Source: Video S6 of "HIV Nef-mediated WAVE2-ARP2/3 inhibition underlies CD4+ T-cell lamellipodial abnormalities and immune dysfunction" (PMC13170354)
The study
The authors infect activated primary human CD4+ T cells in culture with HIV-1 and use time-lapse imaging, electron microscopy and proteomics to study cell shape, migration and the actin cytoskeleton.

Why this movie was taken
The cultures contain both infected and uninfected bystander cells, so a reporter virus was used to tell them apart. The virus is a fully intact, CCR5-tropic HIV-1 (wild type, nef gene present) carrying IRES-EGFP: EGFP-positive cells are infected, EGFP-negative neighbours are counted as uninfected. The opening title card reads "Primary human HIV-1 WT EGFP infected CD4+ T cells, fully intact EGFP reporter virus". Imaging is time-lapse brightfield, with EGFP used to identify infected cells; the last usable frame is a dimmed greyscale view of crowded cells. Original frames were taken 1 s apart and played at 25 frames per second. Many file frames are repeats, and the file may join several clips or title cards. Scale, total real time and how EGFP is displayed are not known.

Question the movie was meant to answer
How do the shape and movement of EGFP-positive cells compare with those of EGFP-negative cells in the same culture?

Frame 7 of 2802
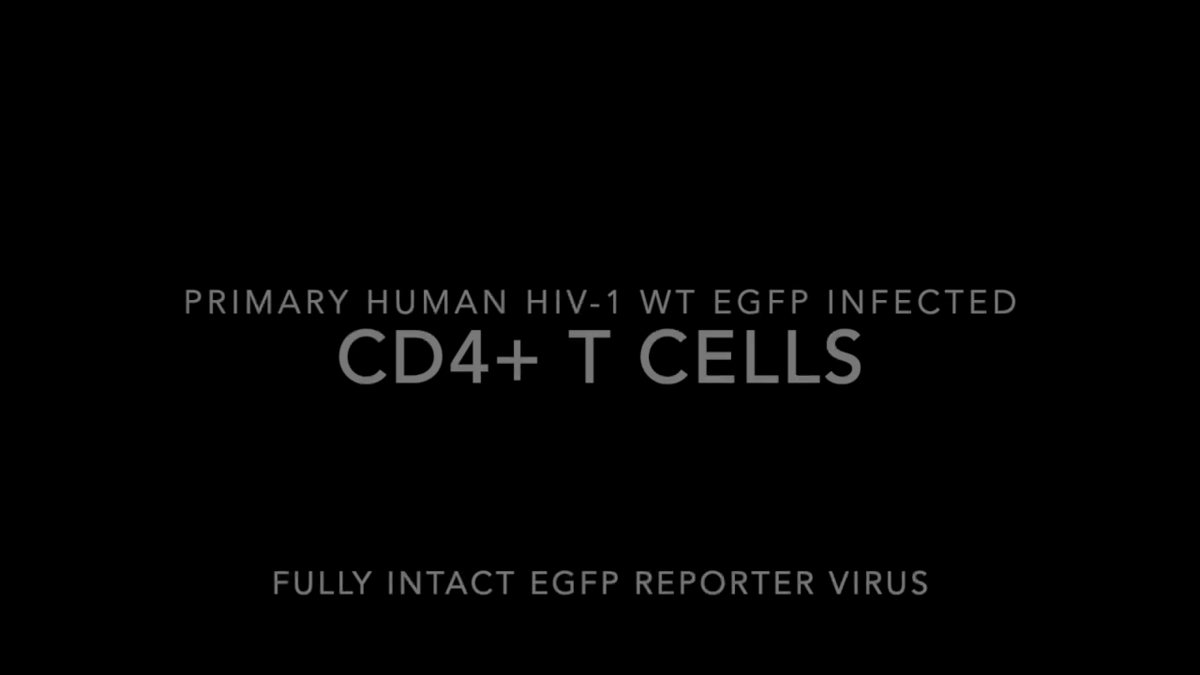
Activated primary CD4+ T cells are the system here, though no cell is visible yet: the frame holds only the title card naming the cells and the intact EGFP reporter virus, so their state cannot be judged.

Activated T cells in general crawl in an amoeboid way. Arp2/3-branched actin, driven by Rac and WAVE, pushes out a thin leading lamellipodium, while RhoA and myosin II contract the rear, where ERM proteins tie membrane to cortex in a knob-like uropod. Shape therefore reads out how the cytoskeleton is polarised, and it can change within seconds to minutes, which suits 1 s sampling.

HIV-1 enters through CD4 and CCR5, integrates, and makes the cell produce viral proteins. In other work, Nef engages PAK2, leading to cofilin inactivation, and reduces ruffling and motility; Gag and Env also act at the plasma membrane. This virus keeps nef, so any of these could contribute.

EGFP is translated from viral RNA through the IRES, so it reports active viral expression. EGFP-negative neighbours share the same medium and crowding, making them good internal controls, although some may be recently or silently infected. The test is whether EGFP-positive cells polarise and crawl differently.

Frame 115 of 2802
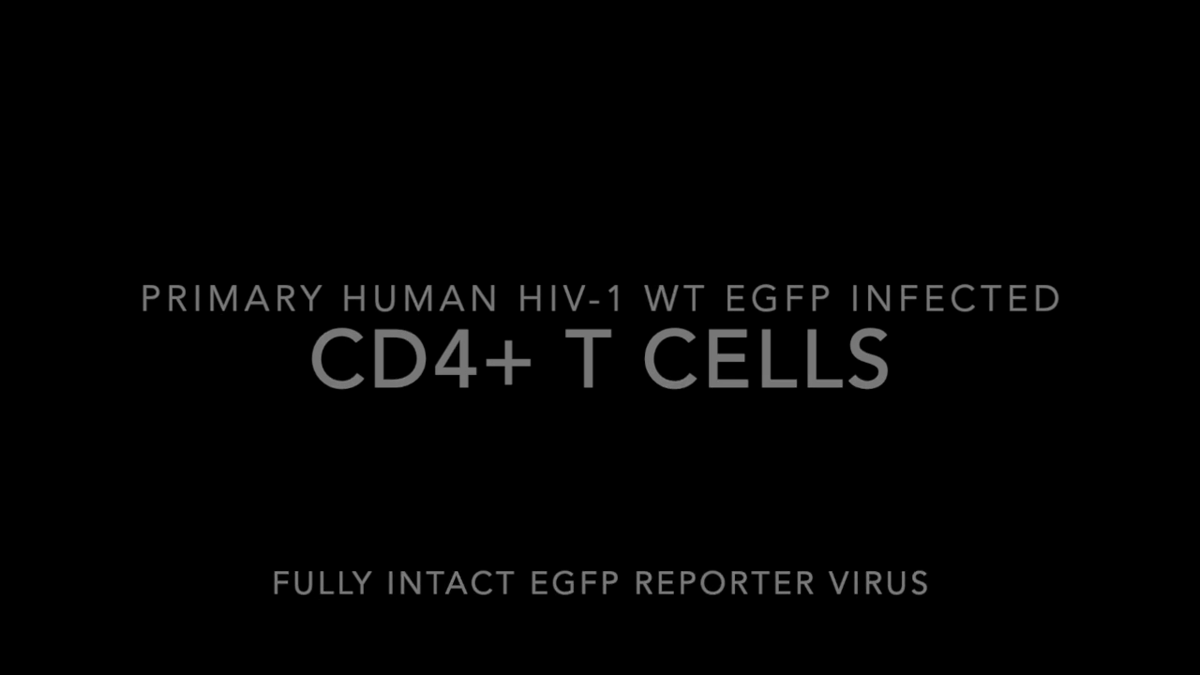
The T cells still cannot be judged, because no cell has appeared: the title card stays up through the interval and is now fading. None of these frames counts as time in the culture, so the 1 s clock for cell movement has not started.

The card's one biological point is "fully intact". A virus with all its genes, env included, can in general spread from cell to cell, so EGFP-positive cells may be at different stages of infection and EGFP-negative ones may include cells infected too recently to express the reporter. That would tend to blur a difference between the groups rather than create one. Accessory proteins besides Nef are presumably also made. In other work Vpr arrests cells in G2, and such cells are often larger, so a change in size or roundness alone would not point to Nef or to actin.

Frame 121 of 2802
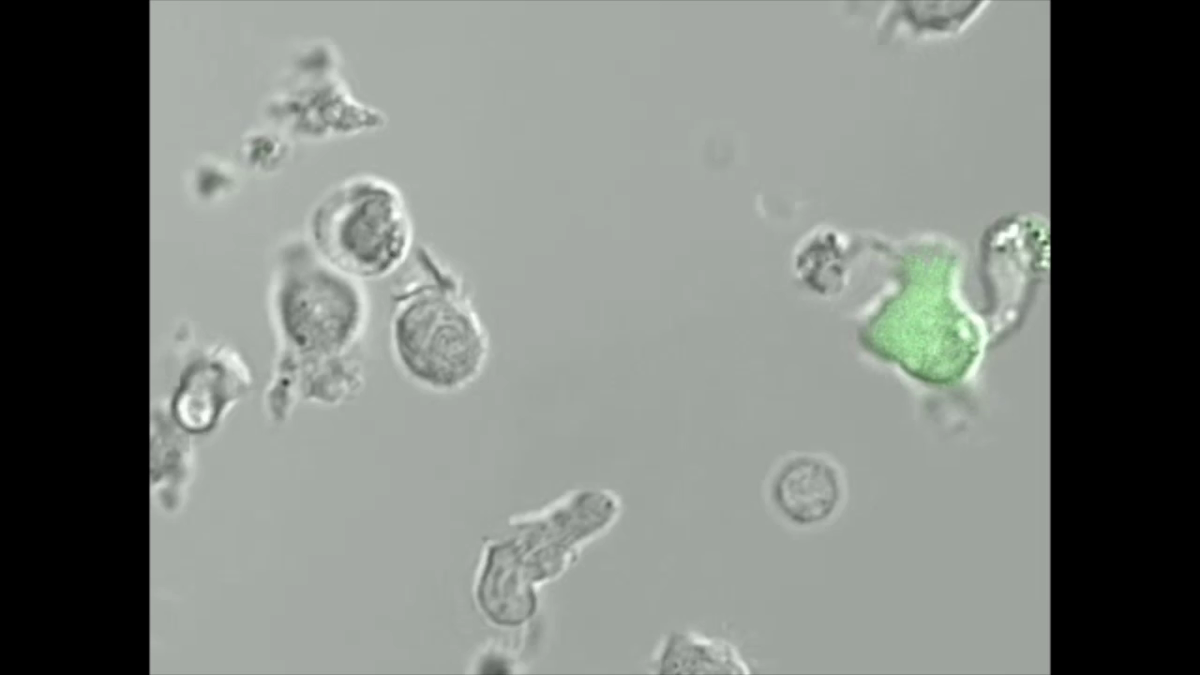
The T cells are now in view, and one is clearly expressing virus: EGFP fills its whole body. Free EGFP diffuses through cytoplasm and nucleus, so it marks viral gene expression but not where Gag or Env sit, and thin actin-rich lamellae would look dim because they hold little volume. This cell is not simply rounded. It has a broad, blunt extension and angular corners, so its cortex can still be deformed, although contact with a granular body on one side and a stretched neighbour on the other may be pulling on it.

EGFP-negative cells vary widely too. One is long and pinched at its middle, probably polarised for crawling, while others are round, one of them small and smooth, perhaps resting. Shrunken, granular bodies are probably dying cells or remnants; the speckled signal in the stretched neighbour may be autofluorescence or residual EGFP, so its infection status is uncertain. Motility cannot be judged yet.

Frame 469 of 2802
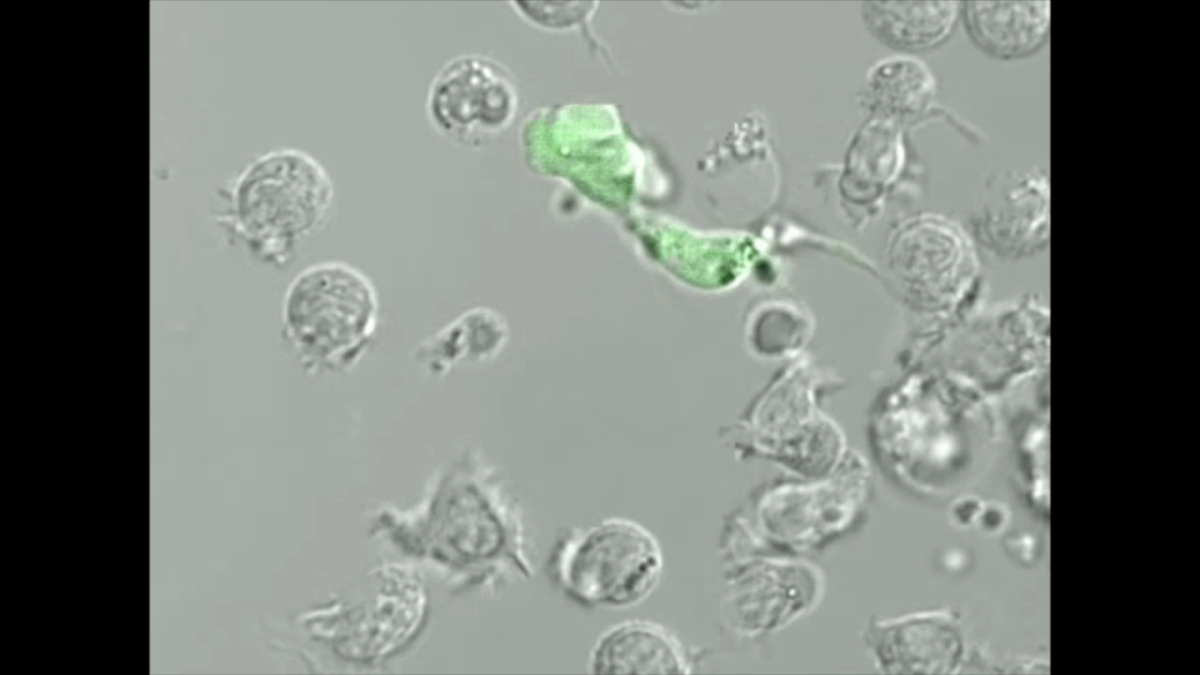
The infected T cell is highly motile but stretched. Its main body moves away by roughly three round-cell diameters, turns, then travels back and beyond by about five. A round EGFP-negative cell, ruffling its edge, stays within half a diameter of one spot meanwhile, so this is crawling and not drift. The body sometimes lifts out of the focal plane, so its brief EGFP dimming need not mean lost expression. It stays joined by a thin neck to a vesicle-rich part. That part sends out a long branched arm, which first looks empty, then fills with EGFP and is later drawn in, and it presses against EGFP-negative neighbours on the way.

Protrusion is therefore not abolished. The neck may persist because myosin-driven retraction or adhesion release lags, or because the front overextends; the arm, which grows and fills, is not simply a stuck tail. Diffuse EGFP on both sides of the neck corrects my doubt about the speckled neighbour: it is probably part of this cell, or a second infected cell tethered or fused to it through Env. In humanised mice, infected T cells, many of them small syncytia, are also elongated (PMC4690882).

Other EGFP-negative cells also trail tails, so elongation is not unique to infection.

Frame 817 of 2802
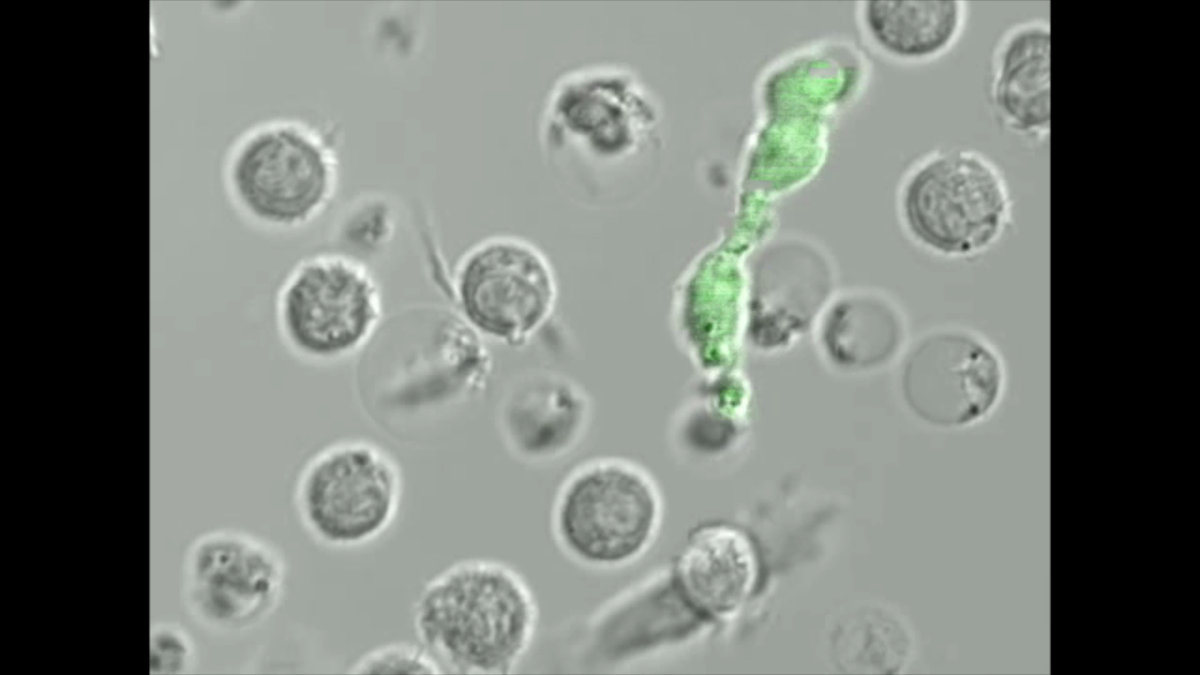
The infected T cell keeps its stretched, two-part shape while remodelling it repeatedly, now almost in place. Its front body folds and lifts toward the viewer, the neck lengthens until the cell curls around a ballooned dead cell, the rear splits into a branched, vesicle-filled tip, and then everything straightens into a beaded chain. So the cortex still protrudes and contracts, but neither end wins: the whole cell shifts by little more than one round-cell diameter. Persistent shape here therefore goes with a front that does not advance, and does not by itself show a rear that fails to retract. Two infected cells joined through Env remain possible, since EGFP fills both sides. The dark vesicles crowding the rear exclude EGFP and may be lysosomes or lipid droplets.

Two round EGFP-negative cells hold their positions throughout, so the field is not drifting. The ballooned dead cell also stays beside the infected cell while loose neighbours change, probably held by sticky contact.

Most EGFP-negative cells are now round with short ruffles, though one near the bottom still trails a long tail. This sharpens the shape contrast, but rests on a single infected structure.

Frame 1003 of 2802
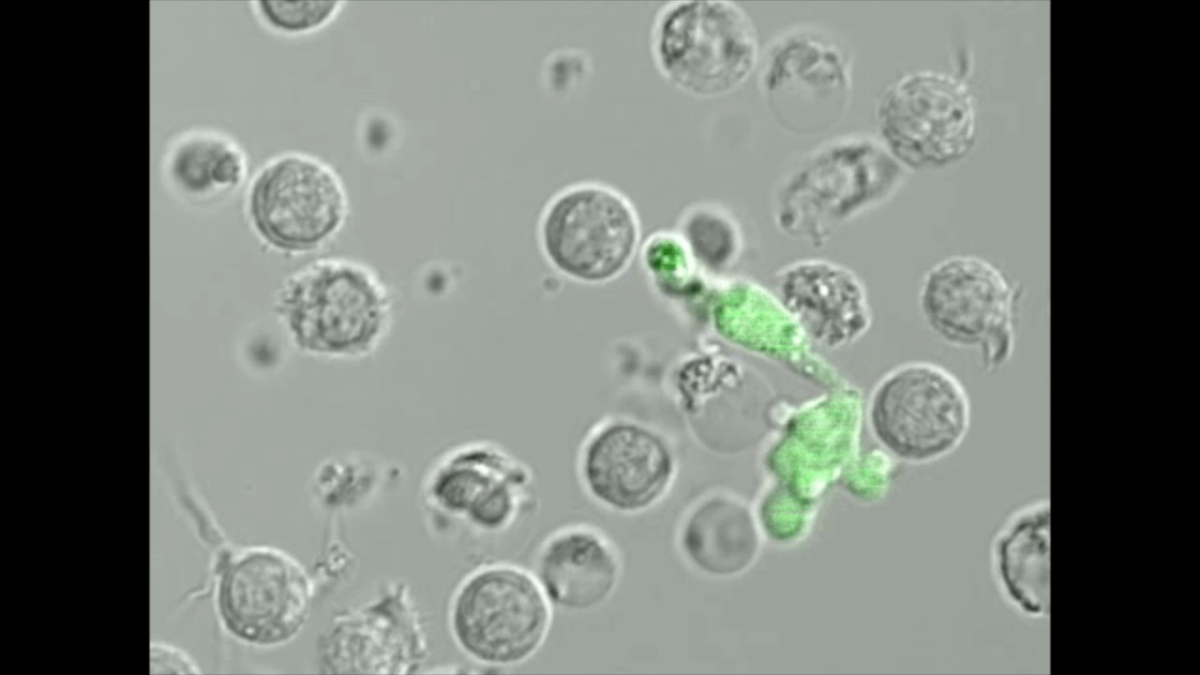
The infected cell now swings around: its front changes sides while its rear is carried the opposite way. The front throws out a cluster of rounded, EGFP-filled lobes, draws them into a branched arm, compacts, then swings past the granular ghost cell and ends in fresh lobes pointing nearly opposite to where it began. Rounded lobes suggest pressure-driven blebbing, where myosin II squeezes cytoplasm through weak spots in the cortex, more than flat Arp2/3 lamellae. Early apoptosis also causes blebbing, but the cell keeps its EGFP and coordinated reshaping. A lobed syncytium remains possible.

The middle body stays spindle-shaped, the neck thins again, and the vesicle-rich tail rounds into a knob on a slender stalk. The tail tip moves more than one cell diameter, with a small dark, probably dead cell staying at its side. The rear is thus not firmly anchored, even though it is never absorbed into the body.

Two round EGFP-negative cells keep nearly the same places, so the field itself is not moving; dead cells that change position are probably loose or being pushed. Most EGFP-negative cells remain round, yet one keeps a curved tail and another extends fine processes, so bystanders also protrude without becoming two-part.

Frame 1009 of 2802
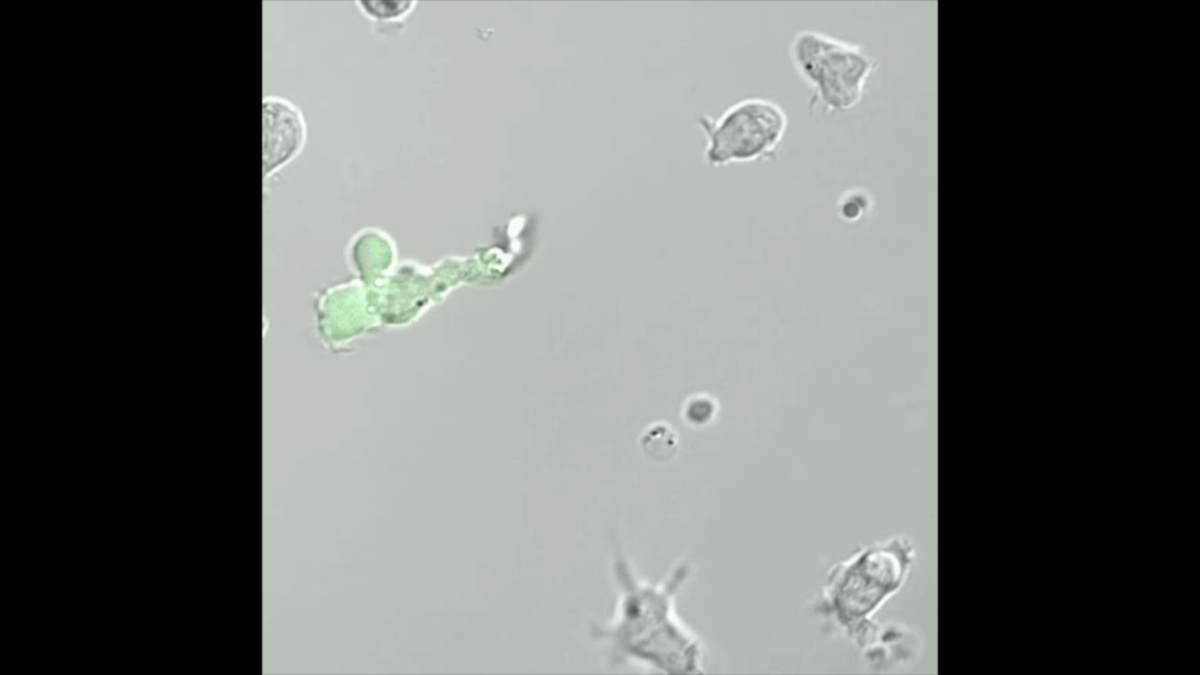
The movie now cuts to a sparser field, so the previous infected structure's story ends unresolved. A second EGFP-positive T cell has a broad front and a narrow, vesicle-studded rear. The front advances relative to nearby debris and divides into a blunt, spiky-edged lobe and a central body, while a smooth, EGFP-filled sphere balloons from the junction. The sphere is probably a bleb, formed when myosin-driven pressure pushes membrane off weakened cortex; the blunt lobe more likely involves actin polymerisation. The rear partly follows, but stays drawn out and its tip lifts out of focus, so retraction is lagging rather than absent.

Finding this form with few neighbours suggests crowding is not required, though a fused or dying cell remains possible. Several EGFP-negative cells here are polarised but compact; one shortens its thin tail. My impression of mostly round bystanders therefore belonged to the earlier field: the contrast may lie in incomplete rear retraction, not polarity itself.

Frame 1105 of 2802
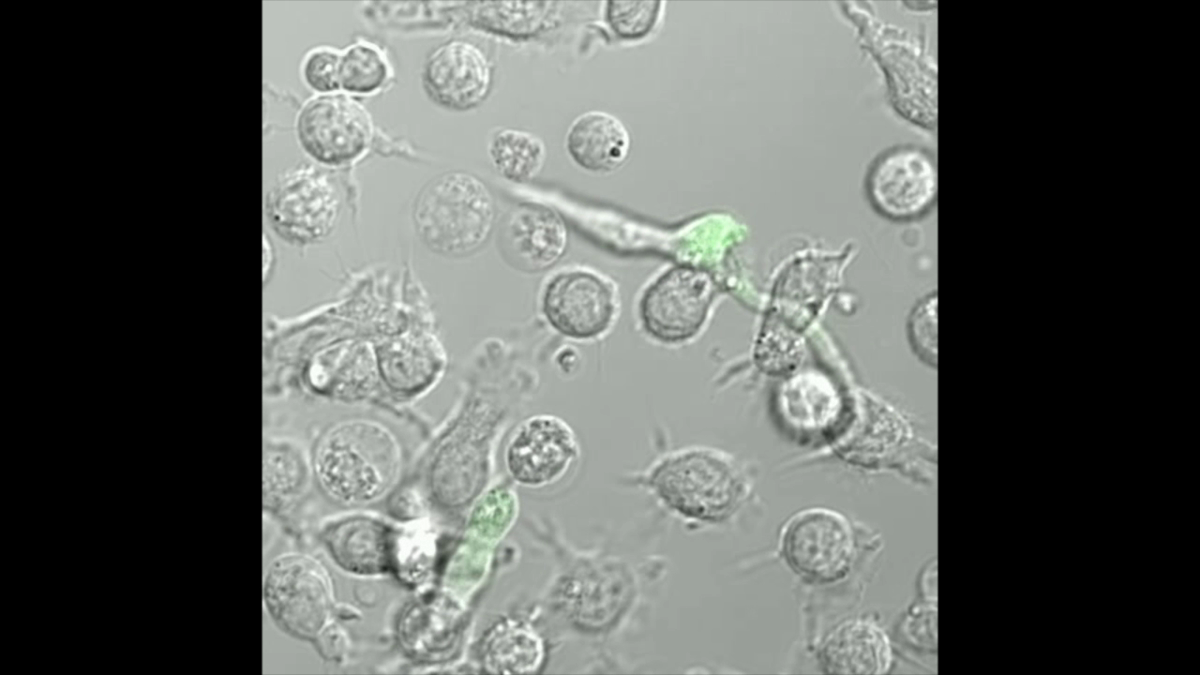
The infected cell from the sparse field crawls away broad end first. Its front gathers into a lobed mass and leaves view, and the vesicle-rich tip follows by about two round-cell diameters relative to nearby debris while the rear shortens, so rear retraction works here. The movie then cuts to a crowded field with an even more extreme form: an EGFP-bright body between two arms, each several cell diameters long. EGFP thins along one arm while the body stays bright and becomes more compact. Cytoplasm may be draining from that arm, though defocus and an overlying cell could also dim it. Why the arms persist is not shown. Their ends may be anchored, or they may be overextended protrusions: in a dye-labelled companion recording of the same study, similar long arms lack the nucleus and most mitochondria, and are identified as extended lamellipodia. A syncytium remains possible.

An EGFP-negative cell offers a useful comparison: it crosses that arm with a ruffled front and brings its granular, uropod-like rear along. Crossing does not visibly sever the arm, which suggests a mechanically tough or differently layered tether.

A second, dimmer infected cell narrows into a column among neighbours. Infected shapes therefore vary, and large, elongated EGFP-negative cells are present too.

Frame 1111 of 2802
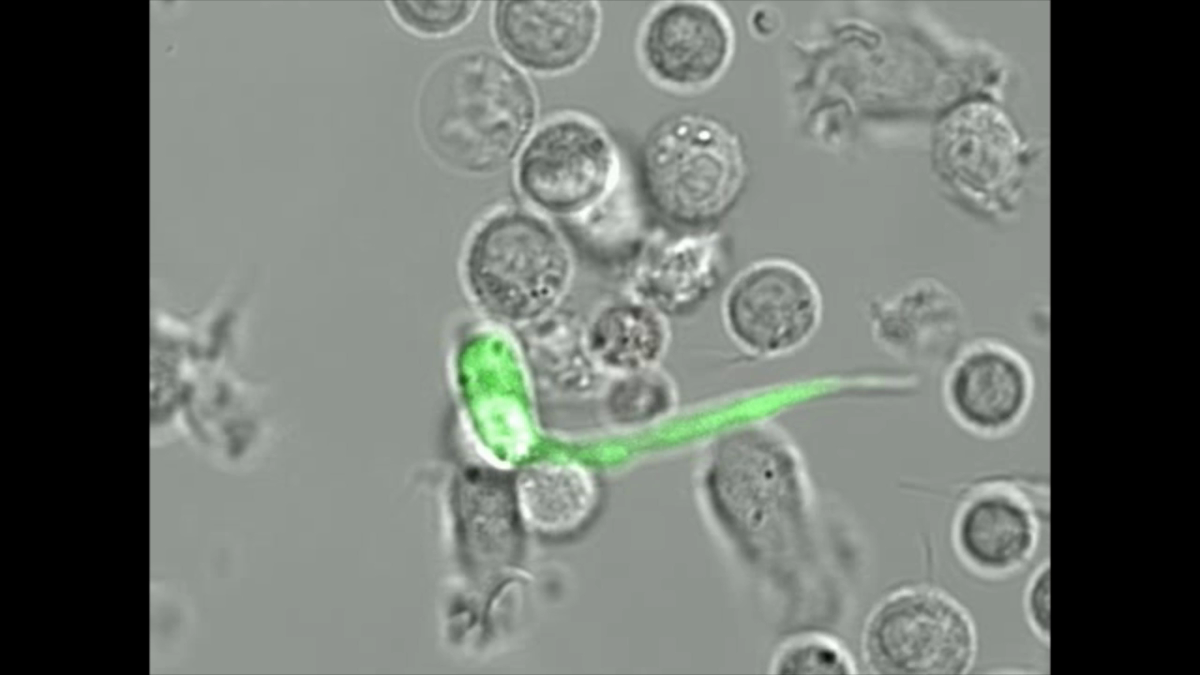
The movie cuts to another field, so this is a new infected T cell and not the next step of the two-armed one. It again pairs a compact body with a very long extension, about four round-cell diameters. EGFP fills most of that extension nearly as strongly as the body, so it is a thick, continuous arm of cytoplasm. Only the tapering tip lacks clear EGFP, probably because it is too thin to hold much volume.

The arm bends sharply where it leaves the body, against a round EGFP-negative cell. The arm could be a stretched rear or an overextended front. The second fits better with a companion recording of the same study, in which the nucleus and most mitochondria of long-armed infected cells stay in the rounded body and the arm is identified as a lamellipodial extension. Dark granules here likewise lie in the body. Too little movement is visible yet to settle it.

Most EGFP-negative cells are round. The elongated ones are broad and ruffled at one end, and none has a comparable arm, which strengthens the contrast in shape.

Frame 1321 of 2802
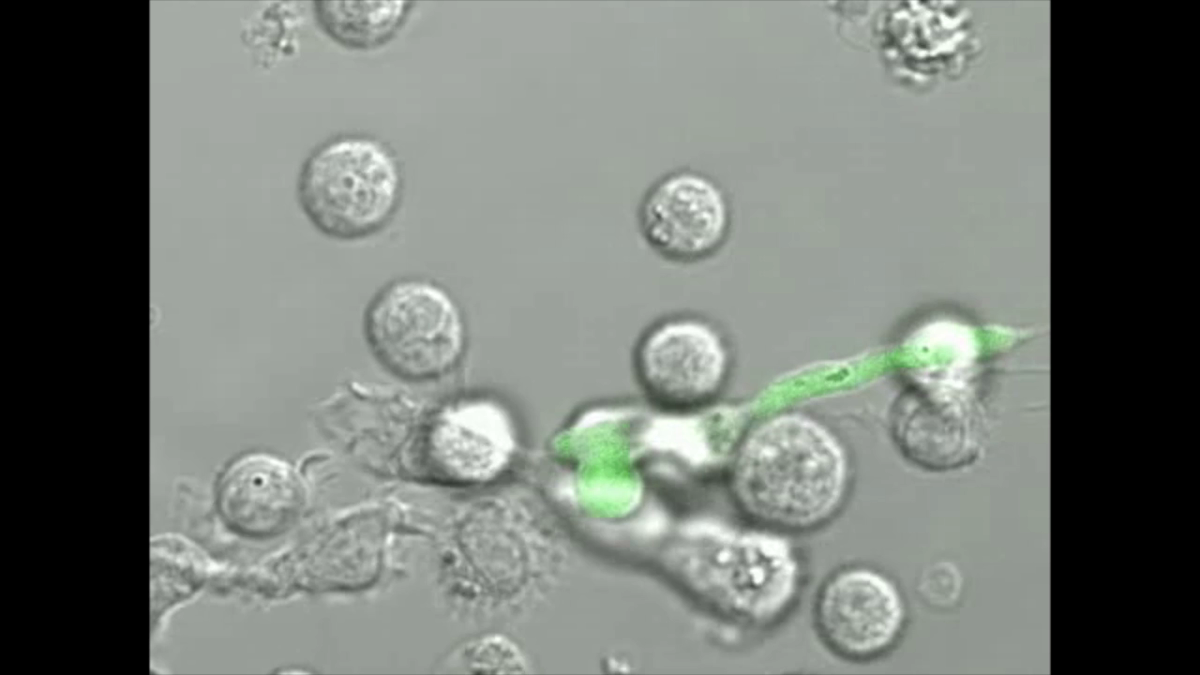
The first infected cell of this interval feeds its arm. Its body empties toward the bend while the arm thickens and shortens, so cytoplasm is probably being squeezed into the arm as the body end contracts. That supports an arm that acts as the front and not as a stuck rear.

The movie then cuts to another field, where an infected structure behaves more like the two-part cells. Its body changes from broad and lobed to round, then spindle-shaped, then small and branched, while a vesicle-rich middle stays wedged beside the same large round EGFP-negative cell and the arm persists. EGFP in the arm first rises, with cytoplasm probably entering from the body, then fades over several images. Its strong return comes almost within one image, as neighbouring cells change focus, so that last step probably reflects focus more than refilling. A second, fused cell also remains possible.

A granular EGFP-negative cell approaches and presses against the structure with its rear following. Whether this contact transfers virus cannot be seen. Another bystander briefly shows a long tail, so length alone does not separate the groups.

